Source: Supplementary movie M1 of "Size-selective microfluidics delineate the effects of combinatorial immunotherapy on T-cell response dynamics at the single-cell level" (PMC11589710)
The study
The authors build a microfluidic chip meant to bring together single cells of very different size, and use it to study how mouse bone-marrow-derived macrophages given LPS and rapamycin affect OT-1 CD8+ T cells.

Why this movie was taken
It belongs to the description of how the chip is loaded, at the large-cell (macrophage) stage. Each trap has a capture cup for a large cell, a capture cup for a small cell, a pairing compartment, and support pillars on either side that let fluid through. Macrophages are about 16-20 µm across. The paper uses flow rates of 1 and 50 µl/min at this stage. The view is a single greyscale, apparently transmitted-light panel of many repeated traps; no fluorescent marker is visible. No clock, scale bar, flow rate or treatment is printed, and the parts of the trap are not labelled. That the cells are macrophages comes from the text, not from a label.

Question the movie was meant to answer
How do large cells behave in the trap array under flow, and where in the traps, if anywhere, are they found over time?

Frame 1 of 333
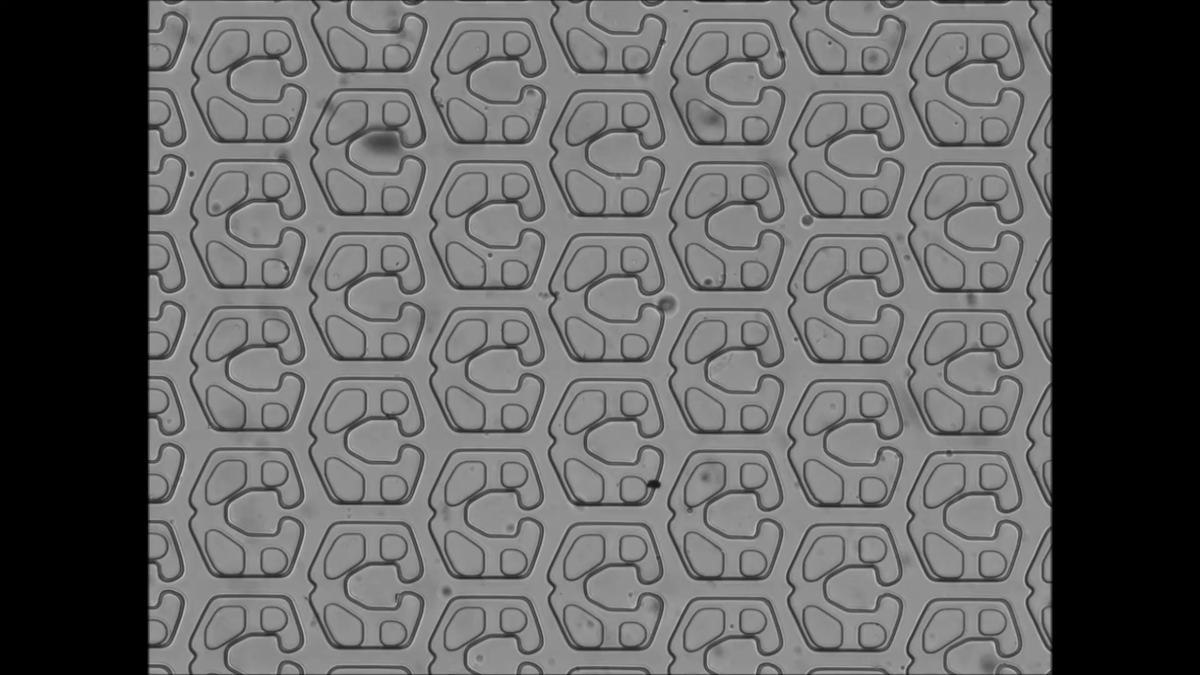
The system is suspended mouse macrophages meeting an array of single-cell traps. Macrophages adhere strongly to surfaces, but in suspension they round up into deformable bodies limited by their cortical actin and their large nucleus. Each trap has an enclosed pairing compartment with a narrow-lipped mouth on one side, a small notch on the opposite face, and pillars around the compartment that let fluid through. From this geometry, the flared mouth is probably the large-cell cup and the notch the small-cell cup, sized for a T cell. In related hydrodynamic traps, gentle flow carries a cell into an empty cup, the seated cell raises the resistance so later cells are diverted, and stronger flow can squeeze it through a constriction. The 1 and 50 µl/min rates could serve those two steps here, but that is a guess. The movie tests where large cells stop, and whether they stay there or move inward.

At the start the array is essentially unloaded, with no clear rounded cell in any compartment. One round body lies just outside a mouth, wider than the gap between its lips, and a smaller one sits in a channel; both could be cells. A single frame cannot show whether either is held or drifting, or which way fluid moves. The dark smudges and specks lack cell outlines and are probably debris.

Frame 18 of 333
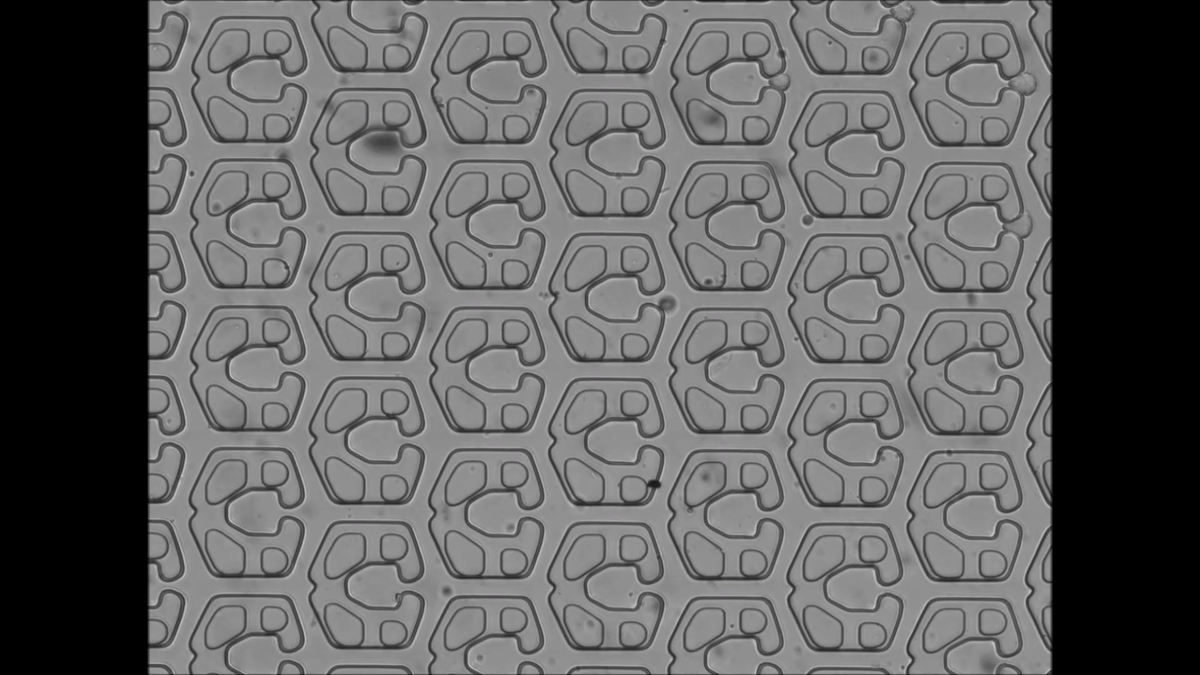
Flow is now delivering large cells to the traps, and the flared mouths catch them, which supports reading the mouth as the large-cell cup. One cell is seated at a right-hand mouth by frame 4, a second appears one trap above it by frame 15, and two more occupy mouths farther along by frame 18. Each arrives between sampled frames and then stays, so transit is quick and capture stable. Filling from the side the mouths face suggests that flow enters there and presses cells against the lips.

The first cell tapers into the gap while its bulk stays outside. Its cortex is probably yielding to the pressure drop, but cortical tension and the bulky nucleus likely resist full entry at this flow. No cell has reached a compartment. Adhesion could help hold them, though seating at matching mouths favours hydrodynamic trapping.

The two bodies noted earlier have not moved, so they are stuck rather than drifting; their identity remains uncertain.

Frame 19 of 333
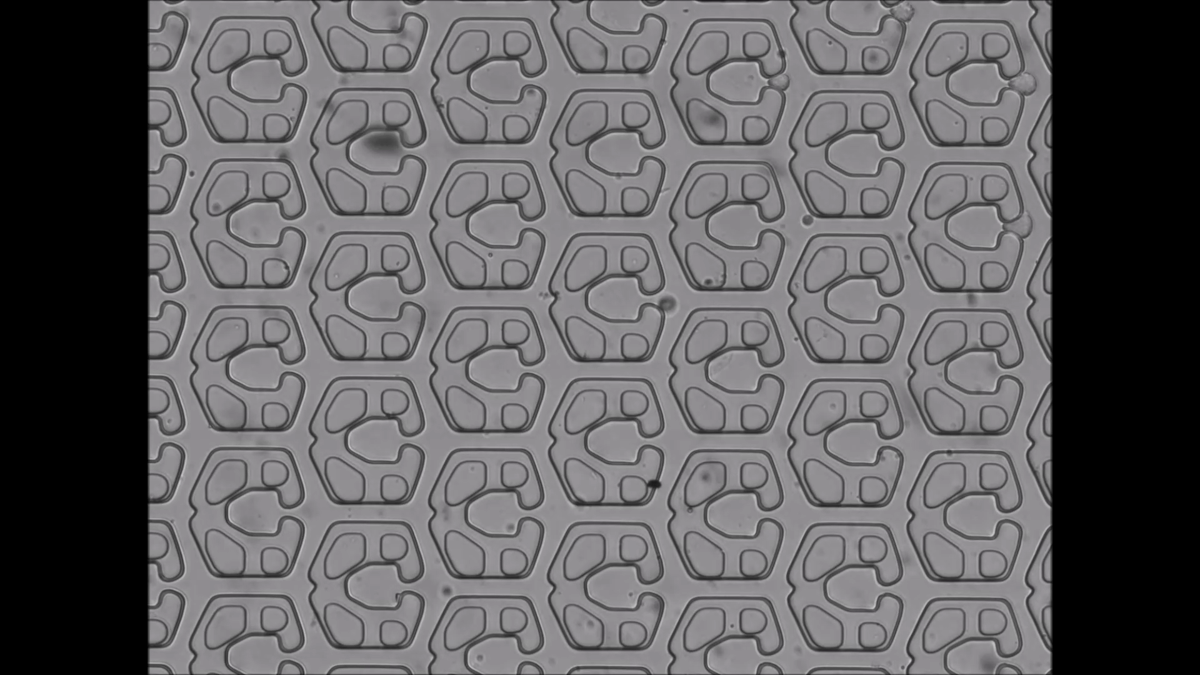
The four captured cells hold their places at the trap mouths over this single-frame step, with no new arrival, release or entry into a compartment. Three of them are clear enough to show the same posture: a narrow tip wedged into the gap between the lips and a rounded body left outside, so the tapering noted for the first cell is shared. Even the visibly smaller cell of the three is held.

Their unchanged shapes suggest that the pressure pushing each cell inward is balanced, at least briefly, by cortical tension, resistance of the nucleus and contact with the lips. Slow creep inward would not show over so short a step, and without visible cell transit the frames cannot tell whether flow is still running. The slight tonal shift affects the whole field, so it does not report a change in the cells.

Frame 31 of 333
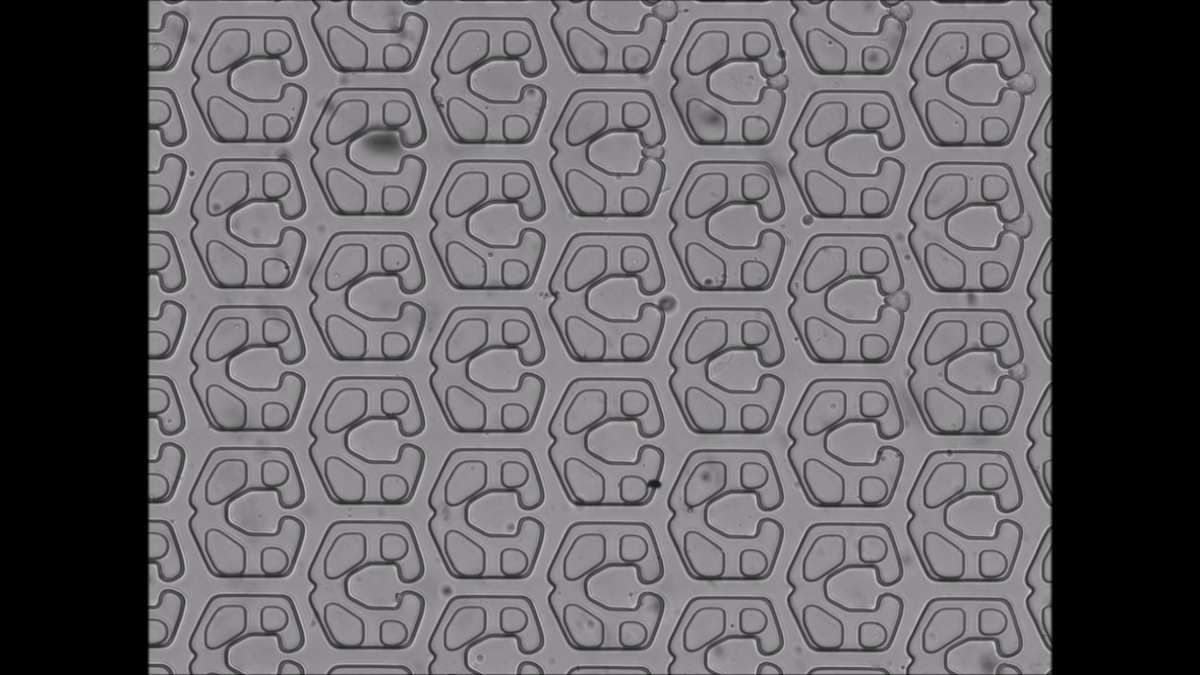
Flow is still delivering cells, which settles the earlier doubt, and the number held at trap mouths doubles from four to eight. Three new cells are seated by frame 25 and a fourth by frame 31, while the first four stay put. Two newcomers lodge farther in from the presumed entry side, although several mouths nearer to it remain empty. Capture is therefore not strictly in order: a cell probably enters a mouth only if its streamline passes close enough, and otherwise slips around the trap.

Each occupied mouth holds one cell, as expected if a seated cell plugs the gap and diverts later arrivals, though no diversion is seen directly.

Two smaller newcomers push a rounded lobe between the lips, with the rest of the body outside. The larger one extends only a narrow tip. Smaller cells probably need less cortical and nuclear deformation to advance, but none has entered a compartment.

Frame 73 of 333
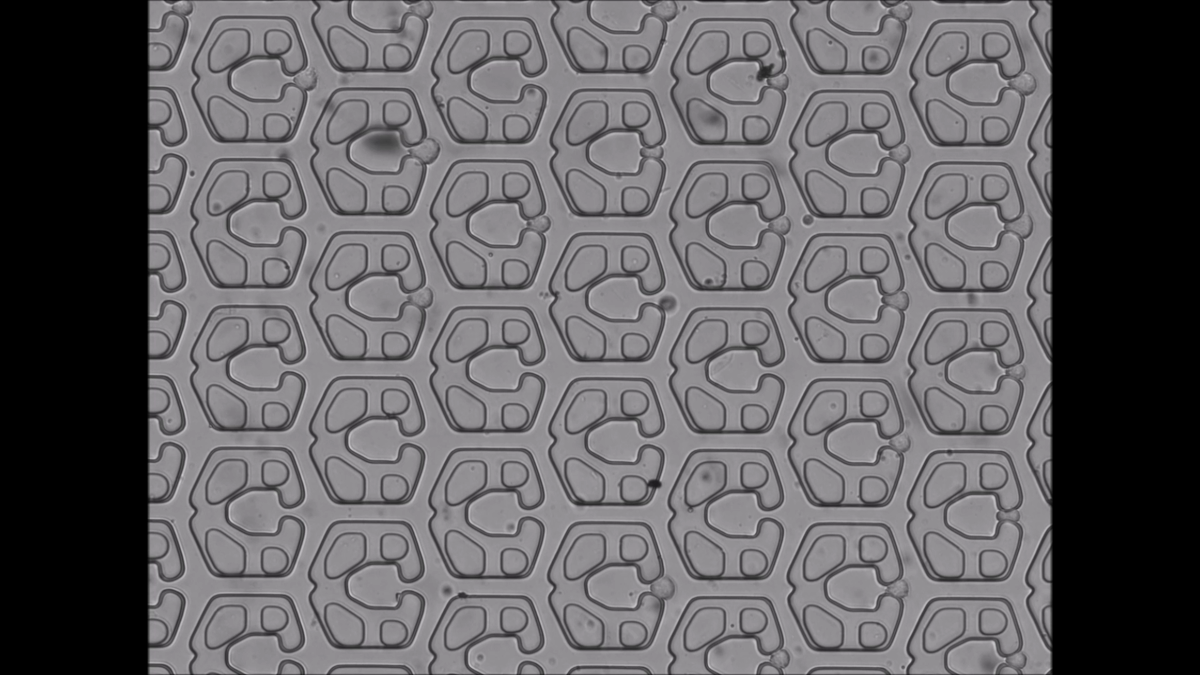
Flow keeps delivering cells, and the trap mouths catch them faster than they lose them: held cells rise from eight to about 22, with all eight earlier ones still in place. Arrivals are spread through the interval and now reach the columns farthest from the presumed entry side, while some nearer mouths stay empty. This strengthens the idea that streamlines, not strict order, decide which trap fills. Occupied mouths still hold single cells, consistent with a seated cell diverting later ones.

One newcomer shows slow deformation after rapid capture. At frame 45 it sits mostly outside the lips with a narrow tip; by frame 52 a broader lobe fills the gap, then changes little through frame 73. In micropipette aspiration, cells behave similarly: the cortex and cytoplasm yield under pressure, then cortical tension or the stiffer nucleus limits further entry. That is probably happening here, though the nucleus is not visible. No cell has reached a compartment, so this flow captures cells without pushing them through.

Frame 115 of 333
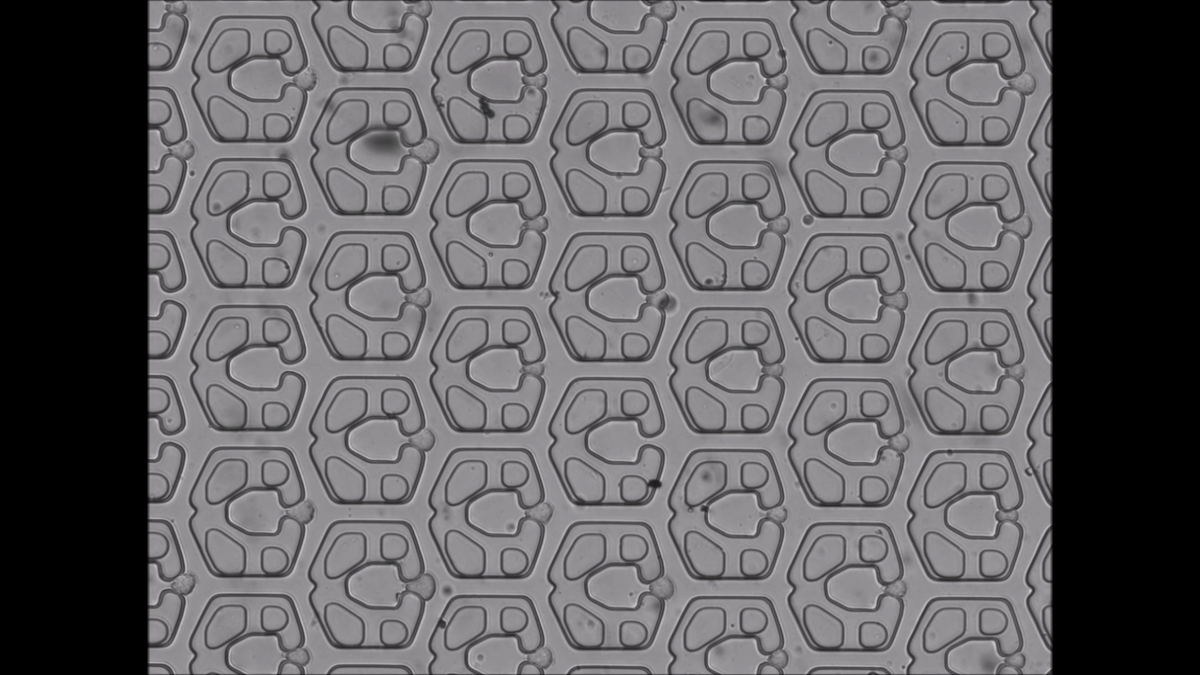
Flow keeps supplying cells, and the array is approaching saturation: held cells rise from about 22 to about 35, leaving only about five visible mouths empty. This gain is close to that of the previous interval although fewer mouths were free, so capture probably depends more on cell supply than on vacancies. The column nearest the presumed entry was already full, and the new cells settle farther in. That fits occupied mouths raising resistance and sending later cells onward, although a mouth among filled neighbours remains empty, so chance still matters.

By frame 80 a cell wedges between the lips beside the stuck dark body noted at the start. That body therefore was not plugging the mouth and probably sits at another height.

Newcomers again push a tip or lobe into the gap, and older cells change little. With no clear losses and no cell in a compartment, cortical tension and probably the nucleus still resist the push at this flow.

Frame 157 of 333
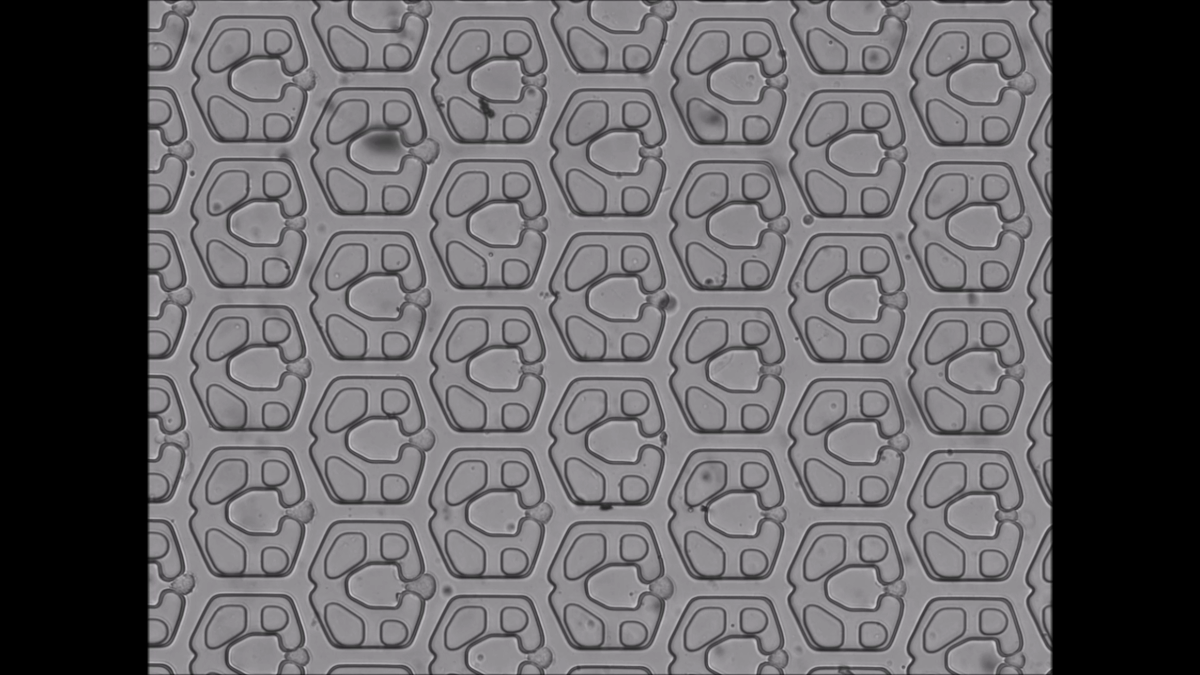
Flow carries cells into almost the last vacancies, so the visible array is close to saturation. Held cells rise from about 35 to about 39, filling four of the five empty mouths, all in the columns farthest from the presumed entry. Capture within this view is now probably limited by vacancies rather than cell supply, which qualifies my earlier reading.

The remaining empty mouth, among filled neighbours, collects a small irregular fragment on its lip by frame 157. The fragment looks like debris rather than a cell, but its arrival suggests fluid still reaches this mouth. A dark clump on the same trap also shifts away from the mouth-facing side, supporting the inferred flow direction.

A few smaller cells seem to sit slightly deeper between the lips, perhaps through slow viscoelastic creep of cortex and cytoplasm. Most cells hold their shape, none is clearly lost, and no compartment contains a cell: this flow still seats cells without pushing them through.

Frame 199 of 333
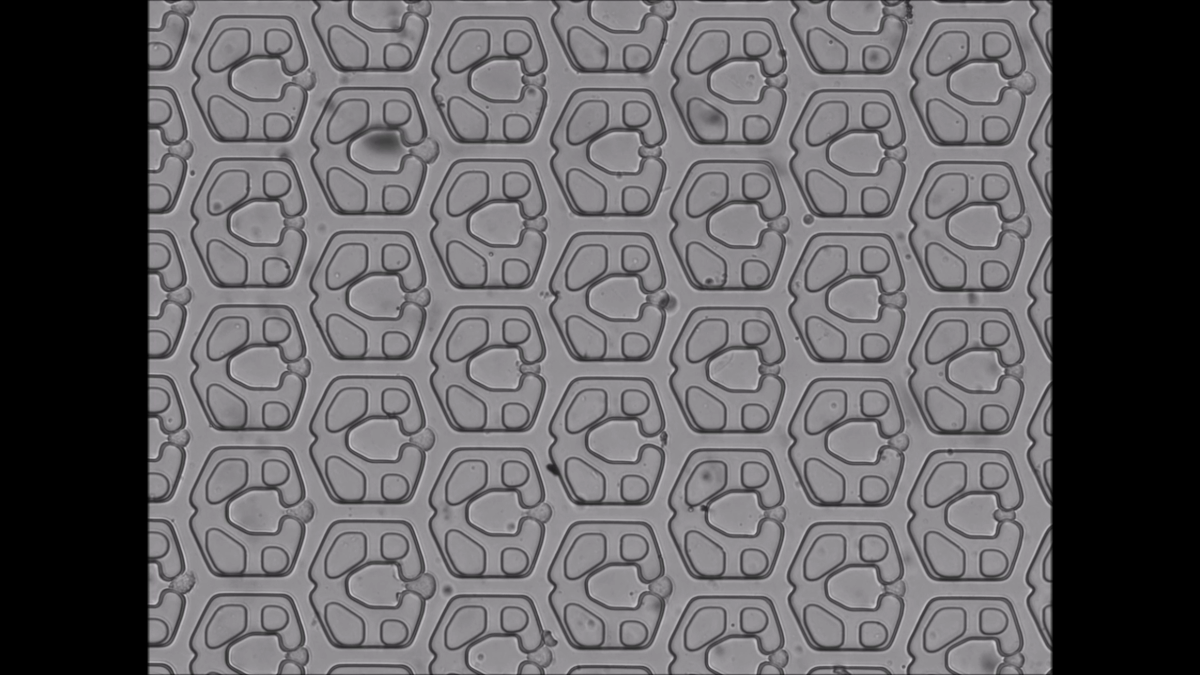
Flow still presses the captured cells against the trap mouths, and the visible array stays essentially saturated: 38 or 39 mouths are held, and the one among filled neighbours remains without a cell. The first turnover also appears. At the edge farthest from the presumed entry, the pale body that already had a lobe between the lips at frame 157 slides inward by frame 160 and is gone by frame 163. Its mouth stays empty until a compact, granular cell seats there by frame 181. An unusually soft, probably damaged body can therefore pass at this flow while the others cannot; its compartment lies outside the view, so its fate is unknown. The refill shows that cells are still being supplied.

Loose material also reports continuing flow. A dark clump slides around its own trap to the mouth-facing-away side by frame 163, another long-stuck clump disappears between frames 187 and 190, and new fragments lodge near two occupied mouths.

A few smaller cells appear slightly deeper between the lips, which could be slow creep of cortex and cytoplasm, but the change is barely larger than the small shift of the whole field. No cell is seen in a compartment. The fragment at the empty mouth may hinder seating, though chance could also explain the vacancy.

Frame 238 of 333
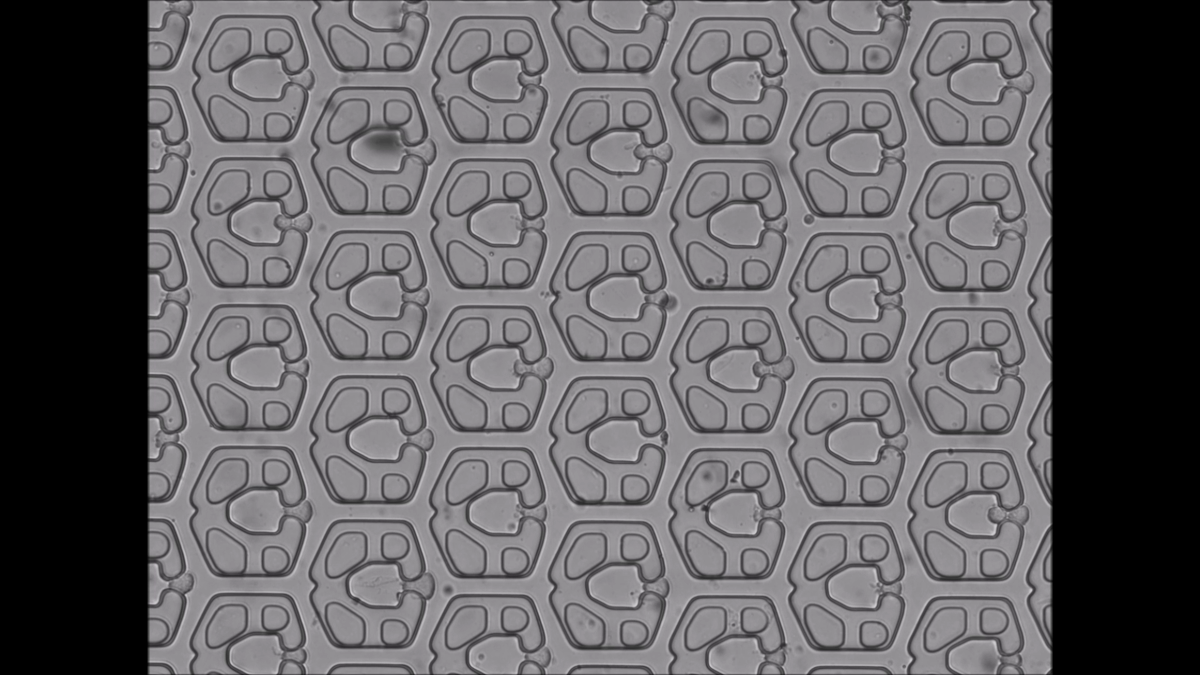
Flow is still delivering cells, and the seated macrophages are now giving way at their inner ends. Newcomers lodge behind cells already deep in the gap, at one mouth by frame 211 and at four more between frames 214 and 229, making dumbbell shapes with material on both sides of the lips. At each mouth the wedged cell keeps its place as the second body appears behind it, so these are most likely pairs rather than replacement by one larger cell. A small, deeply wedged cell leaves room for another outside, so occupancy is not strictly single.

Several other cells keep less bulk outside and show ragged fringes or granular lobes on the compartment side. Material just inside the lips roughly doubles between frames 217 and 238, while the mouth without a cell shows no such growth, so the cells themselves are advancing. They change at different times; one turns ragged only by frame 238. Viscoelastic creep or higher flow could drive this, and the fringes may be blebs, active protrusions or damaged cytoplasm spilling inward. Faint strands in one compartment might be cell material or debris.

No compartment holds a clear intact cell, and the fragment-bearing mouth is still empty.

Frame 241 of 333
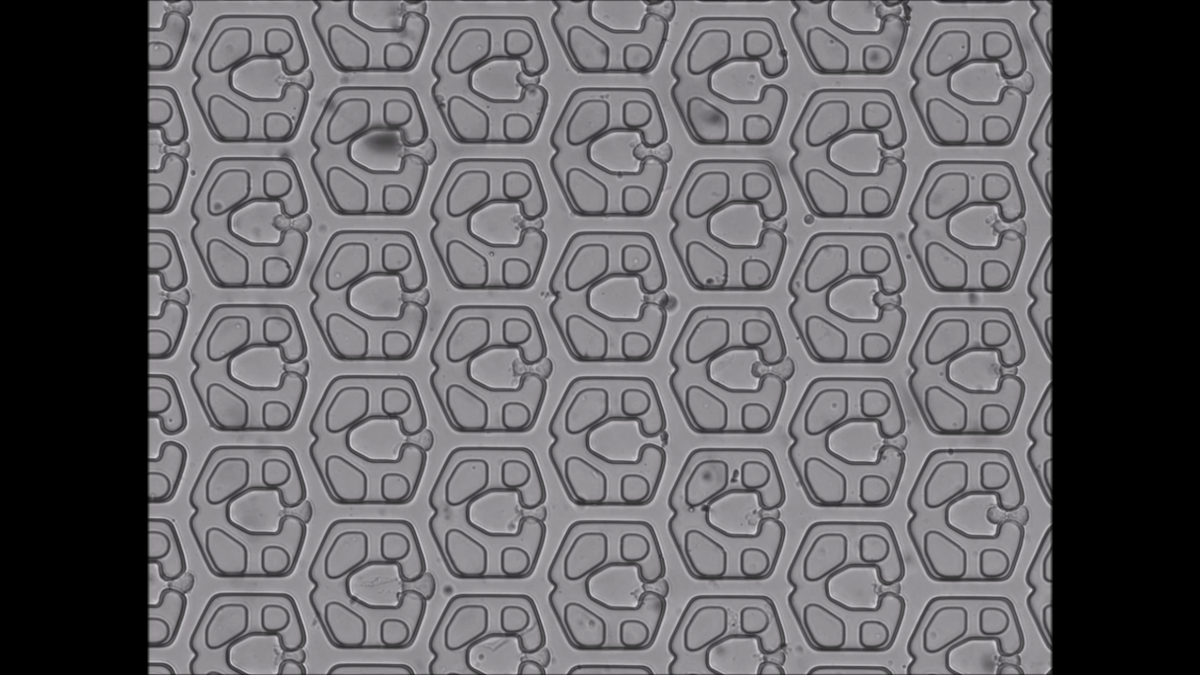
The captured cells are starting to fail at the mouths: two mouths that held ragged, granular cells at frame 238 are empty by frame 241, the first losses since the pale body slipped inward near frame 160. Both cells had already pushed deep between the lips, so they probably gave way inward, although release back into the channel was not seen and cannot be excluded. One emptied trap has its whole compartment in view, and it holds only small specks that were there before the cell left. That cell may have broken up or been swept onward rather than being delivered intact.

Over the same step, several other cells grow granular fringes or thin threads on the compartment side, and strands increase in two compartments, one of them previously clear. Such near-synchronous change after a slower advance suggests a rise in driving pressure, perhaps a step toward 50 µl/min, though no rate is shown and a slight optical change, visible at the cell-free mouth too, exaggerates it. The threads could be membrane tethers or spilled cytoplasm from torn cortex. Most cells, including the dumbbells, still hold their mouths.

